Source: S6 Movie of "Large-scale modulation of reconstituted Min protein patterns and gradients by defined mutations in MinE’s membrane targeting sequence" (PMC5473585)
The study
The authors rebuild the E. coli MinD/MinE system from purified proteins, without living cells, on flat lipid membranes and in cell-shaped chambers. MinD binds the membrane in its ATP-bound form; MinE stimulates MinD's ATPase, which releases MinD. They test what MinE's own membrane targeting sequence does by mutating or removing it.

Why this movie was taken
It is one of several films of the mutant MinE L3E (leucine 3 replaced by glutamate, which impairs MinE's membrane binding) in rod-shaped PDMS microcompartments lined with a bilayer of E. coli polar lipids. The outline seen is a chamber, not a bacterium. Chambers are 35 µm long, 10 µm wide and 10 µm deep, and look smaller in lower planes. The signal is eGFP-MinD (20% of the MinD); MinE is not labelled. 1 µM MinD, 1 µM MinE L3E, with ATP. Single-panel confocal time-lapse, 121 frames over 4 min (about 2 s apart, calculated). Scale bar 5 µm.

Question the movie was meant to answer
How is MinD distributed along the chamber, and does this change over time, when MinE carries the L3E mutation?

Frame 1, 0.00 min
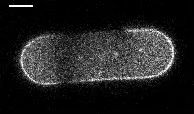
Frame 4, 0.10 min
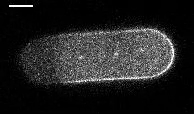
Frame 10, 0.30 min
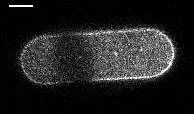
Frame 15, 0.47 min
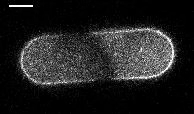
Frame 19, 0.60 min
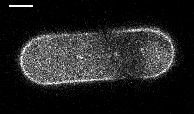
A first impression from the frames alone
One membrane stretch keeps eGFP-MinD through every release wave and ends at a fixed border. Seen: when this cap empties (about 0.67, 1.87-1.93 and 3.07 min) its other side loses most of its rim. This stretch stays lined although the interior beside it darkens, and its border on the lagging wall lies at nearly the same place at 0.00, 1.23, 1.30, 2.97, 3.00 and 3.40 min. Established: MinE normally releases bound MinD, so MinD held through three passes is either not exchanging or replaced as fast as it leaves. Inference: the MinD may be aggregated or trapped in altered or doubled bilayer, or MinE L3E may fail to act there. The last option would be new, because it would make MinE access depend on the local membrane.

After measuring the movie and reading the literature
A stretch of chamber wall ignores Min waves
In one of five artificial cell-shaped chambers filmed, an 11–13 µm stretch of wall keeps a nearly constant coat of MinD while MinD on the rest of the rim is repeatedly stripped off; a local fault in the lining is the likeliest cause but was not tested.

What made this stretch different was not tested: no bleaching, lipid label, MinE label or z-stack exists. What follows on cause is inference from one chamber.

The stretch itself is real. Unrolled around the chamber outline, the eGFP-MinD rim fills and empties about every 72 s except over one continuous piece of the upper right cap and adjoining wall. Its main part holds 143 units whether the interior beside it is bright or dark, while the other half of the same cap falls from 192 to 59, in 3 of 3 passes. Its wall border appears at nearly one place, with 0.3 µm scatter, in all seven groups of frames when the adjoining wall empties; its tip border stays within 0.5 µm. The full length is about 13 µm, slightly more than the reader's 11. Not everything is static: the tip end loses about a quarter of its signal in each pass, the halo dips slightly and then drifts upward over the movie, and only the wall border is narrower than typical moving edges, within their spread.

The floor beside the stretch empties normally, but the out-of-focus halo outside largely persists, so the coat seems to belong to the side wall. Its brightness is that of normally filled membrane, not of a bright aggregate.

Four other movies, one wild type and three L3E, contain none; two of these are weak tests because their rims modulate little. With one of four L3E chambers affected, and with the rest of this rim stripped normally, the mutation alone is not sufficient. I think a local preparation fault most likely (about 65%): inert MinD on defective lining or PDMS, or a bilayer patch cut off from its neighbours. Residual lipid and Min protein on dry PDMS outside such chambers were immobile by FRAP, the nearest known result; a stretch inside the wetted chamber is what differs. Isolated functional bilayer remains open, although very small isolated patches are reported to oscillate.

Whether MinD there exchanges cannot be told. An apparent antiphase gain was not supported by the halo. That MinE L3E fails on this membrane in particular has no direct support; mutants stimulate MinD's ATPase more than wild type.

The paper does not mention the stretch. Fig 3 shows it without comment, and draws its averaged profile along the opposite edge. The practical point is modest: part of this chamber's irregularity may reflect a wall that does not take part.

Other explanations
(1) Isolated but functional bilayer, MinD exchanging with solution while release fronts cannot cross its boundary, ~20% (counted within the 65%). For: normal brightness, fixed borders, slight gain, partial loss at the tip end. Against: MinE can reach it through solution, and even 50-500 nm isolated patches oscillate in vitro according to a review. (2) MinE L3E specifically fails on locally different membrane, ~10%. For: nothing specific; not excluded. Against: L3E strips MinD from the other rim of this chamber and releases it in S3-S5; mutants stimulate MinD ATPase more than wild type; no wild-type test here. (3) Quasi-stationary MinD-rich state pinned by chemistry alone, ~10%. For: stationary MinDE patterns with constant exchange exist. Against: coexistence with full-depth waves across a fixed line is hard without local heterogeneity (inference). (4) Doubled bilayer or attached vesicle, ~5%. Against: brightness not above saturated single membrane. (5) Imaging artefact (tilt, focus, saturation, frozen frames), ~3%. Against: adjoining rim in the same frames cycles at full depth. Unlisted causes, ~7%.

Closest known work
Nearest: PMC4215534 (Zieske & Schwille 2014; opened passages): same kind of chamber; residual lipids and Min proteins immobile by FRAP on dry upper PDMS outside compartments; lipid fluidity checked by FRAP. Same: fixed Min protein on PDMS. Left as new: a fixed stretch inside the wetted chamber, among cycling membrane, in one chamber. PMC6803595 (review; opened passages): stationary MinDE patterns with exchange by FRAP, oscillation on small isolated patches; no fixed stretch bypassed by waves in those passages. PMC6117030 (opened passages): modelled waves on membrane patches follow patch geometry; no locked patch. PMC6922632 (opened passages): minimal MinE peptide lets MinD binding dominate, some constructs give quasi-stationary patterns; global, not local. PMC7986748 (opened passages): flat vesicle stacks on supported bilayer under Min waves; not MinD retention. PMC5217063 (keyword passages only): confined chambers; no matching report in what was returned. PMC10413950 and PMC5214066 (lipid on PDMS; search result only, a check, not opened).

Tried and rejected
Separating rim from interior signal with two templates suggested that the main stretch gains MinD when the rest releases it (correlation -0.8). Not accepted as evidence of exchange: raw rim is flat, and the outer halo, less contaminated by the interior, falls slightly if anything. It is not excluded either. Bleaching as a turnover test was uninformative, because fixed bright spots show no consistent loss (+18, +22, -19% over the movie). Border width as proof of a barrier was dropped: the wall border lies within the spread of moving edges and the tip border is no narrower than them. Frozen frames and saturation were checked.

